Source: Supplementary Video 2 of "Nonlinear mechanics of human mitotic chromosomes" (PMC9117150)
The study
The authors isolate native mitotic chromosomes from human cells arrested with nocodazole, hold them one at a time in dual-trap optical tweezers inside a microfluidic flow cell, and measure how force depends on extension. Chromosome ends carry biotin because the cells express BirA fused to the telomere protein TRF1; the biotin binds streptavidin-coated microspheres.

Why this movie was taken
It is a representative example of the stretching experiment on a chromosome from U2OS cells. Single panel, bright field, no fluorescent marker shown. The two large round objects are polystyrene microspheres (4.6 µm diameter), each held in an optical trap; the chromosome is attached between them. In these force-extension experiments the traps are separated at a constant speed below 0.2 µm/s. Force is recorded separately and is not displayed. The printed clock (min:sec) runs from 00:00 to 02:54. Scale bar 3 µm. The exact speed and the number of stretches in this movie are not stated.

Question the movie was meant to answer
How do the length and shape of a single chromosome held between two beads change, if at all, when the beads are moved relative to each other?

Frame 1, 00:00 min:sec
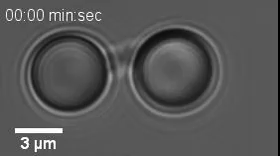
A single human mitotic chromosome bridges two trapped beads, held through its ends: biotin deposited at the telomeres by BirA-TRF1 grips streptavidin on each microsphere. The chromosome is two sister chromatids, each a very long DNA molecule wrapped on nucleosomes. From other work, condensins fold this chromatin into loops around a protein-rich axis that also contains topoisomerase IIα, while cohesin holds the sisters together mainly at the centromere. Nocodazole removes spindle microtubules and keeps the checkpoint on, so the cells stop before anaphase with chromosomes compact and sisters still paired. In a dividing cell this structure must bear spindle pulling without losing its form. Here the traps replace the spindle and pull the ends apart slowly, testing whether the loop network extends, thins, recoils or yields.

At the start the chromosome is short and probably under little tension. The bead surfaces are only about 2 µm apart, and the chromatin between them, visible only because it refracts light differently from the buffer, forms a low-contrast, irregular bridge lying partly off the line joining the bead centres. A taut chromosome should lie straighter, so it is probably slack, although off-centre attachment could look similar. Bead diffraction rings overlap the bridge, so its width and sister chromatids cannot be resolved.

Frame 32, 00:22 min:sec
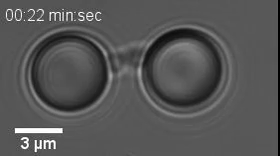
The chromosome is now being drawn out slowly and stays connected at both ends. One bead holds still while the other retreats steadily by about 0.6 µm in 22 s, roughly 0.03 µm/s and well within the stated speed limit. The chromatin follows without an abrupt jump or break, so the telomere attachments and the chromosome's internal links are holding.

As the gap opens, more of the chromosome emerges from the beads' diffraction rings as a broad, denser body. It has not clearly narrowed, and it still lies off the line joining the bead centres. That suggests this early movement is mostly taking up slack and reorienting the chromosome, probably with some gentle extension of its flexible chromatin loops. Persistent off-axis placement makes off-centre attachment more plausible than before, though slack is not excluded. Without the force trace, wider bead separation cannot be equated with chromosome strain.

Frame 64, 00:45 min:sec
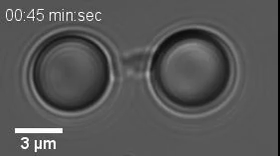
The chromosome now appears to be carrying tension rather than simply losing slack. The driven bead retreats another 0.5 µm or so, and the bead that had held still creeps about 0.1 µm after it, so the gap widens by only about 0.4 µm. A trapped bead behaves like one on a spring, so this gradual shift probably means the chromosome is pulling it off its trap centre; slow trap drift could look similar.

The chromatin bridge also lies closer to the line joining the bead centres and looks slightly slimmer and straighter, as expected when load aligns a flexible body. Underneath, chromatin loops and the links between them are probably being reoriented and extended along the pull. Both attachments hold, and no sudden lengthening suggests a failing link. The remaining offset could reflect off-centre attachment or bending not yet pulled straight, and overlapping diffraction rings keep the width change uncertain.

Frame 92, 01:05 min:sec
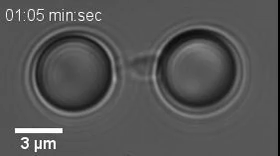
The chromosome is now passing more of the pull on to the other bead, as a body that resists stretch would. The driven bead retreats about 0.4 µm, and the opposite bead follows by about 0.15 µm, so the gap grows by only about 0.25 µm. That is a somewhat larger following share than before, and the displacement builds smoothly in the same direction, which strengthens the tension reading, although drift is not excluded. The chromosome may be stiffening as its more compliant chromatin is drawn taut and load shifts to the condensin-organised loops and their links, but only the force trace could show this.

The chromatin bridge now tapers toward the following bead while staying broad at the driven one. Load may be converging on a smaller telomeric attachment there, with several anchor points, perhaps on both sisters, spreading the other end. Diffraction rings could exaggerate this taper. No jump or recoil suggests that an attachment or internal link has given way.

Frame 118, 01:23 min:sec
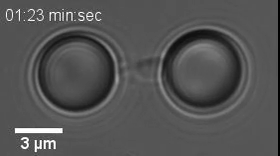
The chromosome is resisting the pull more strongly as it lengthens. The driven bead retreats about 0.35 µm and the other follows by about 0.17 µm, so only about half of the imposed movement becomes added gap, compared with nearly all of it at first. The driven bead has also slowed, from about 0.03 to 0.02 µm/s, as the other sped up. If the trap speed is constant, this suggests that the chromosome is dragging both beads inward against their traps, which drift of one trap would not explain. Those small shifts are near the measurement limit.

The chromatin stays wedge-shaped, broad at the driven bead and narrow at the other, without clear further thinning. Probably the compliant loops are largely drawn out and load is passing to stiffer condensin-organised regions, which would strain-stiffen the chromosome. Smooth motion without recoil indicates that the telomere attachments and internal links still hold.

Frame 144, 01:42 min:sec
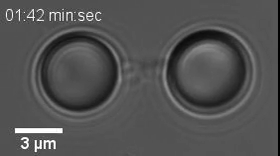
The chromosome is now so stiff that most of the pull is passed through it rather than lengthening it. The driven bead retreats about 0.3 µm and the other follows by about 0.2 µm, so the gap grows by only about 0.1 µm. The driven bead has slowed again, to roughly 0.016 µm/s; if the trap speed is constant, both beads are being held back against their traps. This continued trend supports strain-stiffening, with load probably shifting from compliant chromatin to the axis and loop links, although the small shifts carry measurement error.

The chromatin now looks fainter and more even along its length, with granular material also near the following bead, so the taper I read as load converging on a small attachment was less secure than I suggested. Chromatin drawn thinner along the pull could lower contrast, but so could a slight tilt or focus change. The motion stays gradual, without recoil, so nothing indicates a failed attachment or internal link.

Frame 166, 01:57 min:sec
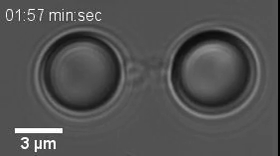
The chromosome remains stiff and loaded, passing most of the pull to the other bead instead of lengthening. The driven bead retreats about 0.3 µm and the other follows by about 0.2 µm, so the gap again widens by only about 0.1 µm. The driven bead moves at about 0.02 µm/s, so its earlier slowing has not clearly continued. The two bead speeds still add up to roughly 0.03 µm/s, the starting speed, as expected if similar traps separate steadily and the chromosome holds both beads back.

The chromatin looks uneven: a bulky granular body stays beside the following bead, while a fainter, slimmer stretch reaches the driven one. This reverses the taper I described at 01:05, so that reading of where load converges should be dropped. Some regions may be extending more than others, perhaps where loops are less densely linked, but focus and bead rings could contribute. Smooth motion without recoil shows no sign of a failed attachment.

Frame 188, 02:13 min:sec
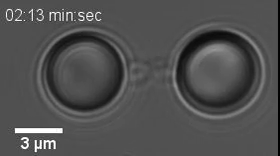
The chromosome is still under rising load but yields little. The driven bead retreats about 0.3 µm and the other follows by nearly 0.2 µm, so only about 0.1 µm is added to the gap, much as in the previous interval. The following bead has now been pulled about 1 µm from its starting place, so tension is probably the highest yet. Its share of the motion has levelled off, however, so continued stiffening is no longer evident; small differences would be lost in measurement error.

The granular body stays beside the following bead and the fainter stretch still reaches the driven one, so this unevenness persists as load builds. Regional differences in loop density or linkage could cause it, but so could orientation and bead rings. The bridge has not clearly thinned. Probably the condensin-organised axis and loop links, already drawn taut, now share the added load with little further lengthening. Motion is smooth without recoil, so no attachment or major internal link has visibly failed.

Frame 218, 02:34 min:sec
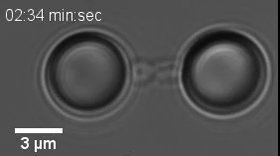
The chromosome keeps resisting the pull but is still lengthening. The driven bead retreats about 0.35 µm in 21 s and the other follows by about 0.2 µm, so the gap gains about 0.15 µm. The following share stays near half, as in the previous two intervals, so load is probably still rising on a chromosome whose stiffness shows no clear further increase.

The chromatin now shows a waist where its upper and lower outlines pinch together, with fine lines fanning out from it toward each bead; toward the driven bead there are three. These could be sister chromatids drawn parallel by tension and held together at the centromere, where cohesin persists, or sisters crossing over each other. The outer lines lie about 1.4 µm apart, and isolated human chromatids are about 0.6 µm across (PMC12246412), so the lines could instead be the two outer edges of paired chromatids and the boundary between them. Bead rings and focus can also create such lines, so no identity is secure. Contrast has recovered while the chromosome lengthened, so its earlier fading was probably largely a matter of focus or height rather than thinning. Steady motion without recoil shows the attachments still holding.

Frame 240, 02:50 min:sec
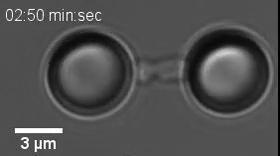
The chromosome still gives length under what is probably its highest load. The driven bead retreats about 0.3 µm and the other follows by only about 0.1 to 0.15 µm, so the gap widens by roughly 0.15 µm, at least as much as before. The chromosome is therefore stiff but not at a limit of extension: its loops, loop links or axis can still be drawn out, or links may be starting to yield, which only the force trace could separate. Both beads also change optically, most quickly in the last few seconds. Laterally loaded beads can shift along the trap's axis, so high tension may be displacing them out of plane, although a focus change would look similar and makes their positions less certain.

The waist persists through the interval beside the following bead, and the two outer strands keep running roughly parallel from it toward the driven bead, while the line between them fades late as the optics change. This fits side-by-side sister chromatids joined or crossing at the waist, and nothing shows them rearranging. The bridge remains continuous, so neither attachment has visibly failed.

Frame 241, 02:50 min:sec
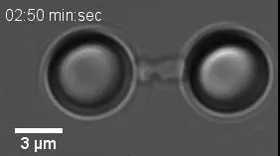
The chromosome shows no change here: the clock still reads 02:50, neither bead moves measurably, and the chromatin stays continuous between them. This is effectively the same moment as the last note, so it cannot distinguish a steady hold from the slow pull seen before, or reveal slow relaxation.

The two outer strands and the waist beside the following bead are still present, while the fine detail between them is smeared. With an unchanged clock and no bead movement, that loss of detail is most simply image compression rather than chromatin unfolding or sisters separating. The loaded chromosome therefore remains attached and continuous right up to this point, with no sign of recoil or of a slipping telomere attachment.

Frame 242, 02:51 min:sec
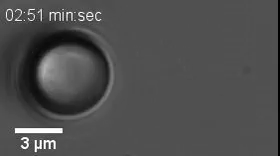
The loaded bridge has been lost abruptly: within about a second the driven bead and the visible chromosome are gone, and the following bead lies about 1.4 µm back, away from where its partner was. That puts it within about 0.1 µm of its position at 00:00, so it has probably recoiled to its trap centre. This is strong support for chromosome tension, rather than drift, having displaced it.

A break in the chromosome or a telomere attachment would by itself let the driven bead recoil into its own trap, which should still be largely in view. Its absence suggests that the chromosome's resistance exceeded the trap's hold and pulled that bead out, so the chromosome need not have broken. In later work, traps of about 0.6 pN/nm hold similar beads up to about 600 pN (PMC13658011), equivalent to roughly 1 µm of displacement if linear, so the 1.3 µm reached here could be near the limit if the traps were similar. A blurred shadow beyond the remaining bead could be the escaped bead, perhaps still tethered, but this is uncertain. Switching off or rapidly moving the trap could look similar. The optical changes at 02:50 may have been an early sign of bead escape.

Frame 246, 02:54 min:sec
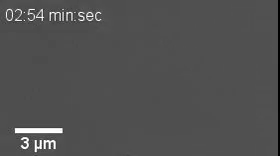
The chromosome is no longer under observation. The remaining bead holds its place for about two seconds, with only its rings changing as if it shifted slightly in depth, and then vanishes within about a second. Holding still after the recoil fits a bead resting unloaded in its trap, which supports the tension reading. What seems to be one small particle drifts about 5 µm toward it, so fluid or chamber is probably moving, but drag at a few micrometres per second is under 1 pN, too weak to overcome an intact trap of this kind. With no visible chromatin pulling on it, its loss more likely reflects trap release or movement. That makes operator intervention a stronger alternative for the first bead's loss too, so my 02:51 preference for chromosome-driven escape should be held less firmly.

Across the movie, the chromosome remained continuous while the bead gap grew from about 2 to about 4 µm. It added less length per unit of pull until about 01:42, then a roughly steady amount until the bridge was lost. This fits a compliant chromatin network that stiffens as its condensin-organised loops and links take up load, without reaching a fixed limit. No controlled return was seen, so whether the stretch was reversible, and whether or where the bridge failed, remain unknown.

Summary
A mitotic chromosome bears load as a network: from other work, condensins fold nucleosome-wrapped DNA into loops around a protein axis, and cohesin pairs the two sister chromatids. Here, biotinylated telomeres couple that network to two trapped beads. At 00:00 the chromosome spans a gap of about 2 µm, probably slack or weakly loaded. By 00:22 it follows the retreating bead smoothly while the other stays still. From 00:45 it draws the following bead along, and the gap reaches about 3.3 µm at 01:05. It then lengthens less per unit of pull until about 01:42, after which roughly half or less of the driven bead's movement becomes added gap; the gap is about 3.7 µm at 01:57 and just over 4 µm at 02:50, still growing. Chromatin stays continuous, probably straightening first and then passing load to stiffer loop links and axis. At 02:51 the driven bead and visible chromosome disappear, and the following bead springs back about 1.4 µm to near its starting place, strong support for tension. That bead vanishes by 02:54, so trap release or operator intervention remains possible.

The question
Partly answered. The chromosome's visible span roughly doubles, from about 2 µm (00:00) to just over 4 µm (02:50), as the beads separate. Early growth includes slack uptake, so this is not a measured strain. The frames from 00:00 to 01:42 show length gain per unit of pull falling, those from 01:42 to 02:50 show it holding roughly steady, and the recoil at 02:51 supports high tension. Shape changes are less certain: the bridge moves from about 0.4 µm off the bead axis onto it by 01:42, and a waist with separate strands appears late, but narrowing is not clear because bead rings and focus interfere. Reversibility, stiffness and the failure site are not shown, since there is no controlled return or force trace. In the paper's cycling movie of another U2OS chromosome, the following bead returns to its starting place on each release, as elastic tension would predict.

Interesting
First, the chromosome adds about 1.2 µm in the first 65 s and about 0.45 µm in the last 53 s, yet its gain stops falling at about 01:42. This could mean early strain-stiffening followed by more gradual stiffening or slow yielding, though weakening of the traps at large bead displacement could distort it; confidence is moderate for the stiffening and low for the plateau. Other work reports unusually gradual stiffening, explained by parts of unequal stiffness tightening in turn (PMC13658011), and mostly linear responses at slow pulling rates (PMC12246412). Force-extension cycles at several speeds, with and without acute condensin or topoisomerase IIα depletion, would test it.

Second, the bridge appears roughly 1.5 µm wide at both 01:05 and 02:48 despite lengthening. Chromatin may become less dense, taking up buffer, rather than conserve volume; confidence is low because diffraction rings blur its edges. Fluorescent histone imaging in three dimensions, with simultaneous force, would measure volume.

Third, the waist seen from 02:34 to 02:50, with strands fanning toward both beads, could be sister chromatids sharing load, joined at the centromere or twisted around each other, or simply the edges of paired chromatids. Confidence is low, since focus changed over the same period. Centromeres are much softer than the whole chromosome (PMC13658011), so a centromeric waist should stretch most. Labelling CENP-A and the condensin axes, then cleaving cohesin during the pull, would distinguish these options.

